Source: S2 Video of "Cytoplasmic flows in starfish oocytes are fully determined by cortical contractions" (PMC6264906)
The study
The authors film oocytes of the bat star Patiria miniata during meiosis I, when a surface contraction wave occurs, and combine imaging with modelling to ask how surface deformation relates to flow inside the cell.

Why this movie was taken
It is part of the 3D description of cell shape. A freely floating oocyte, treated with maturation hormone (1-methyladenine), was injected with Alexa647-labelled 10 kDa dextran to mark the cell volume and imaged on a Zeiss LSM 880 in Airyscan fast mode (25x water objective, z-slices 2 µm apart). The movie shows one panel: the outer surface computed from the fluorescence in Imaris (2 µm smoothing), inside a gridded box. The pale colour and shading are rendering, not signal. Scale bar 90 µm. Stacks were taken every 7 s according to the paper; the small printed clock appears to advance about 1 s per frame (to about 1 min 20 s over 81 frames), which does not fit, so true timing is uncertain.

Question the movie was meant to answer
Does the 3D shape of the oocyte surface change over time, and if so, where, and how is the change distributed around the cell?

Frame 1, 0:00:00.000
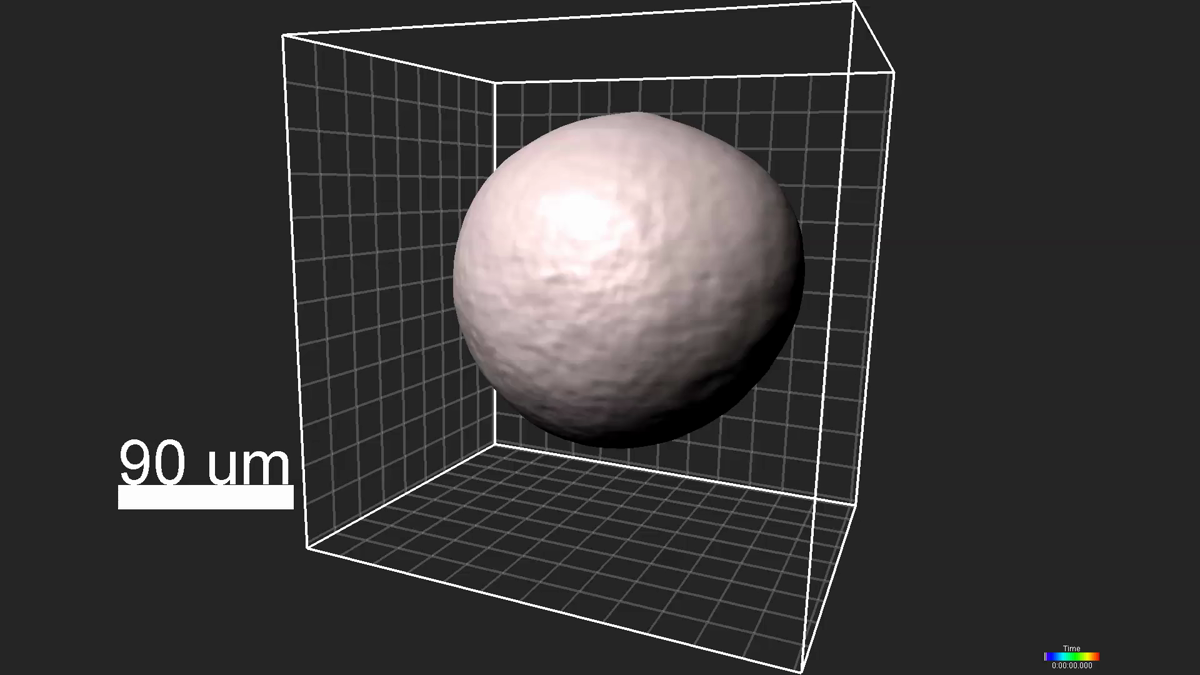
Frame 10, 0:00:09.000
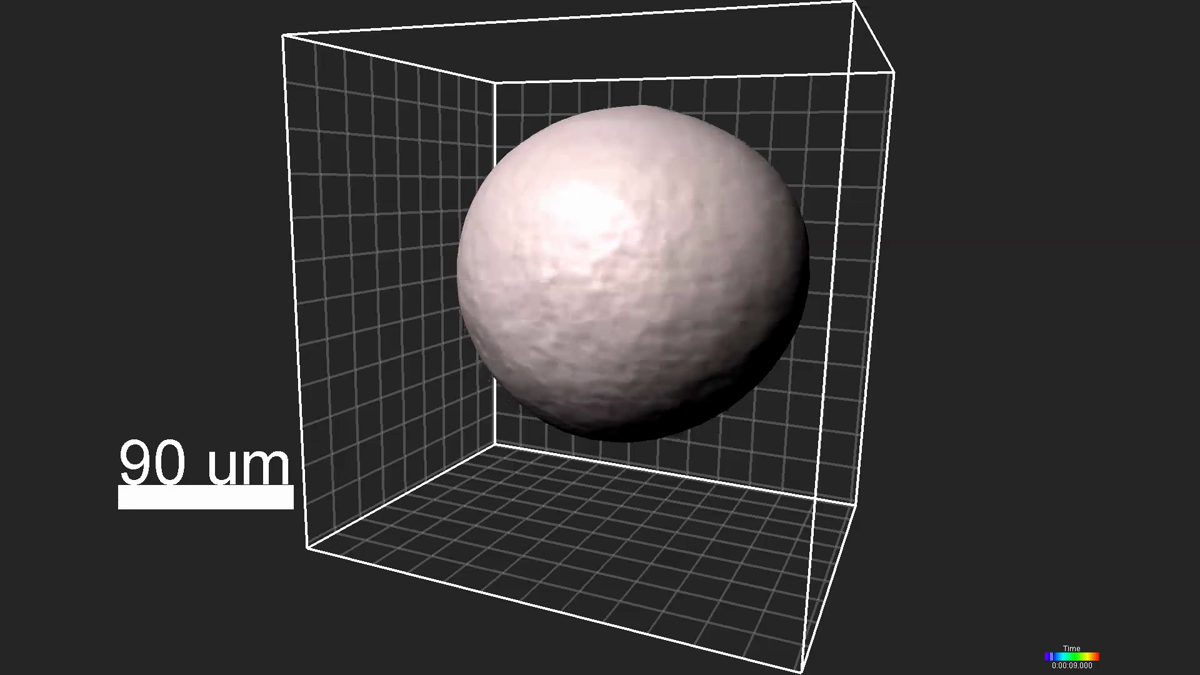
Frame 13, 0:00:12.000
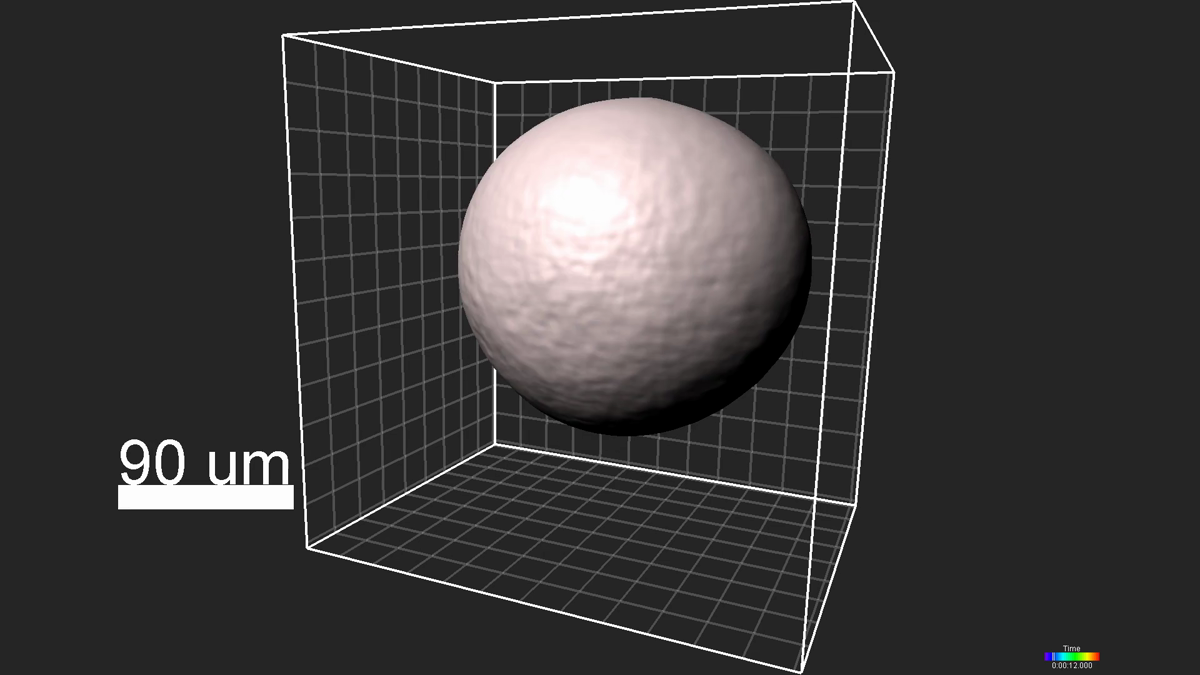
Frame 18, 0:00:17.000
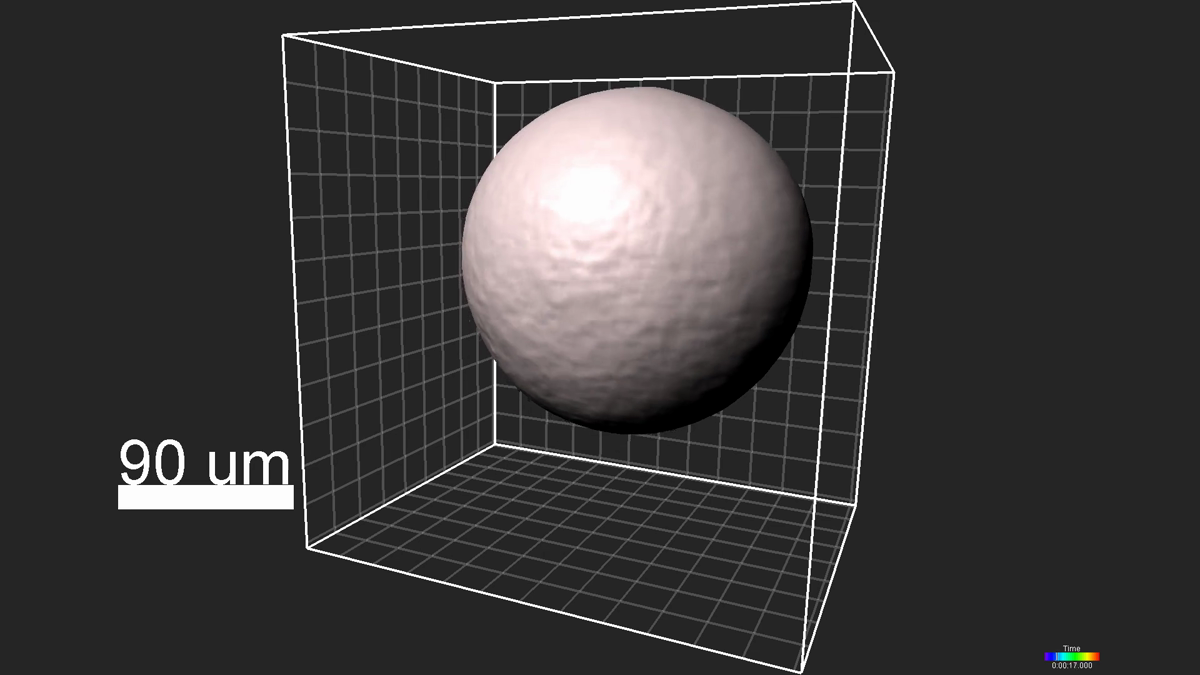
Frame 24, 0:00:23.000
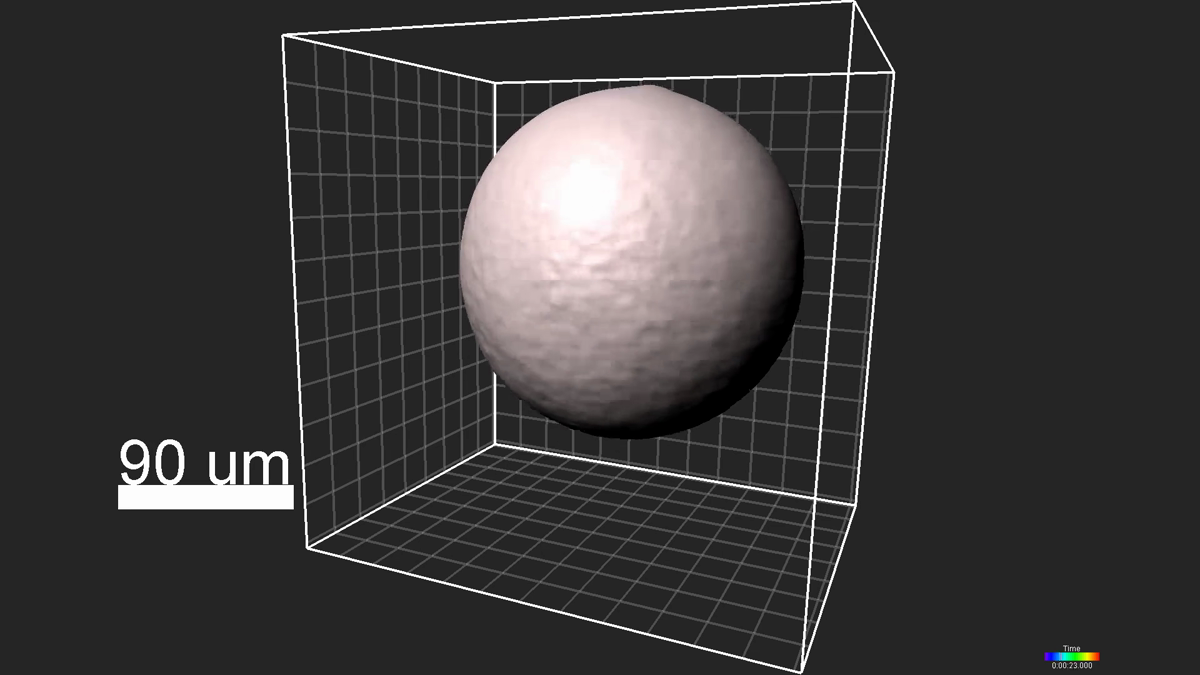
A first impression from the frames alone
The whole cell shuttles along its animal-vegetal axis in phase with the contraction wave and returns near its start. The notes dismissed this motion as drift, but across the movie it has a pattern. By rough outline reading, the body midpoint moves animal-ward by about 10 µm up to frames 21-24, while flattening lies in the vegetal half and at the equator. It then moves vegetal-ward by nearly 20 µm to about frame 39, while the animal cap contracts, and returns close to its starting level by frames 75-81. Both poles move in the same direction each time, the animal pole two to three times as far as the vegetal pole. Random drift would not be expected to reverse at the same moments as the shape and then come back. Sideways motion does not return: the cell creeps steadily to one side later in the movie. Possible causes (inference) are a travelling contraction moving a free cell in viscous fluid, as a squirming body does; a soft contact with dish, jelly or envelope that holds the vegetal side and makes deformation one-sided; or a change in depth while resting on the chamber floor, projected by the oblique view. If real, lab-frame cytoplasmic flow measurements would contain this translation.

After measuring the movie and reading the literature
Starfish egg cells shuttle as contraction wave passes
In 4 of 4 untreated starfish oocytes measured, the whole cell slides 5-10 µm toward its animal pole early in the contraction wave, reverses before its waist is narrowest, and then slides about 17-20 µm the other way; only one of them is back at its start when its movie ends.

The first reader saw the oocyte shuttle along its animal-vegetal axis and doubted that it was drift. The motion is real. Outlining all 81 frames, the centre climbs about 10 µm toward the animal pole by frame 20, falls about 19 µm by frame 40, and ends within about 1 µm of its start. Both poles travel the same way, the animal pole a little over twice as far.

What is missing comes first: the main movie has no fixed marker, I had no oocyte without a wave, and the test of what the cell pushes against was clean in only one of two cells.

The pattern repeats in 3 of 3 other untreated oocytes, so 4 of 4. Before the wave, S3 wanders 1 µm against 17 overall; S11 wanders 4 against 19. The return to start is seen in 1 of 4. The single blebbistatin cell shows a smaller, untidy version with sideways shifts as large, and decides little.

The motion is ordered with the wave, not simultaneous with its shape: in 4 of 4 cells it reverses before the waist is narrowest. At reversal the band lies just vegetal of the equator in two of three tracked cells and animal of it in S6. A cell recoiling from cortex drawn toward the band would behave roughly so. Passive pinning of the vegetal pole would not, because in S3 that pole rises about 11 µm.

A free swimmer must have nearly zero mean surface velocity; a drifting or carried one has the full cell velocity. Fitting particle motion inside the cells, S3 gives 6-13% of cell velocity, near free swimming. S6 gives clearly non-zero means in three of four windows, two opposite to the cell's motion, and its debris is dragged unevenly. Contact with glass or jelly therefore stays open; cells in those chambers are flattened. Cortical flow itself was not seen.

The paper knows part of this. Fig 1 shows the cell at different heights without plotting it, Figs 2 and 3 remove it by using the centre-of-mass frame, Fig 6 shows the reversing flow, and the model fits the movement at each time step as something occurring 'during imaging'. Whole-cell motion is about 0.35-0.44 of the central flow in four of six windows, less in two; the authors' fit allows for it.

New is the amplitude, the 4 of 4 repeat and the timing. Free swimming is unproven; beads beside a suspended oocyte would decide it.

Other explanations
(a) Stage or focus drift, about 4%. For: S6 debris moves the cell's way by about 0.3-1 of the cell's displacement, so a common part cannot be removed there; S11 wanders 4 µm before its wave. Against: sign and order in 4 of 4; S3 bubble and blurry blob do not move rigidly with the cell; S3 surface mean is near zero, where drift would give the full velocity. (b) Passive vegetal anchoring, below 5%: both poles move the same way, and the S3 vegetal pole rises about 11 µm. (c) Traction on glass, jelly or envelope, about 30%. For: cells are flattened in the 2D chambers; uneven debris drag and non-zero surface mean in S6. Against: S3 surface mean only 6-13% of cell velocity; the dish cell of the main movie, placed freely, also shuttles, though it may rest on the bottom. (d) Rolling or sinking seen obliquely, below 5%: S3, S6, S11 show it in the image plane. (e) Segmentation bias, below 2%: both edges share the motion and PIV agrees with contour in S3 and S6.

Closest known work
Nearest opened: PMC6264906 (source). Same: cells, reversing flow, CM movement as a fitted nuisance term. Left as new: its amplitude, repeat in 4 of 4 cells, timing against the waist, and the surface-mean test. PMC5636809 (Bischof 2017; keyword passages only): travelling band from vegetal to animal pole in about 7 min; no whole-cell displacement in the passages found. Not opened, titles and openings only: PMC5070036 (Volvox squirmer), PMC4328143 (stable-bleb motility), PMC10866705 (ascidian oocyte cortical flow); surface or cortical flow in other systems.

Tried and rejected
Dropped from my first version: 'reverses when the band reaches the equator' (true of 2 of 3 tracked cells at best), 'about half of the central flow', and the hand extrapolation of surface velocity (replaced by a fit with bootstrap). Against my reading: S6 surface mean non-zero in 3 of 4 windows and its reversal with the band at 72 degrees; S6 has no quiet baseline; S11 wanders 4 µm before the wave; S9 is not clean: a 2-3 µm perpendicular shift at frames 50-75 and a further drop after frame 500 exceed its animal-ward blip (about +1.7, then -4.7 µm near frames 330-356; PIV +0.10 then -0.20 µm/frame), and its frame interval is unknown; non-return in 3 of 4. First S3 bubble track failed (caught the page margin); the redo is usable only at frames 481-661. The blurry S3 blob may be lens dirt. S6 debris: 11 tracks, some perhaps swapped. Fit of PIV is low-order and assumes axial symmetry and an unbounded sphere. S12 not opened (limit).

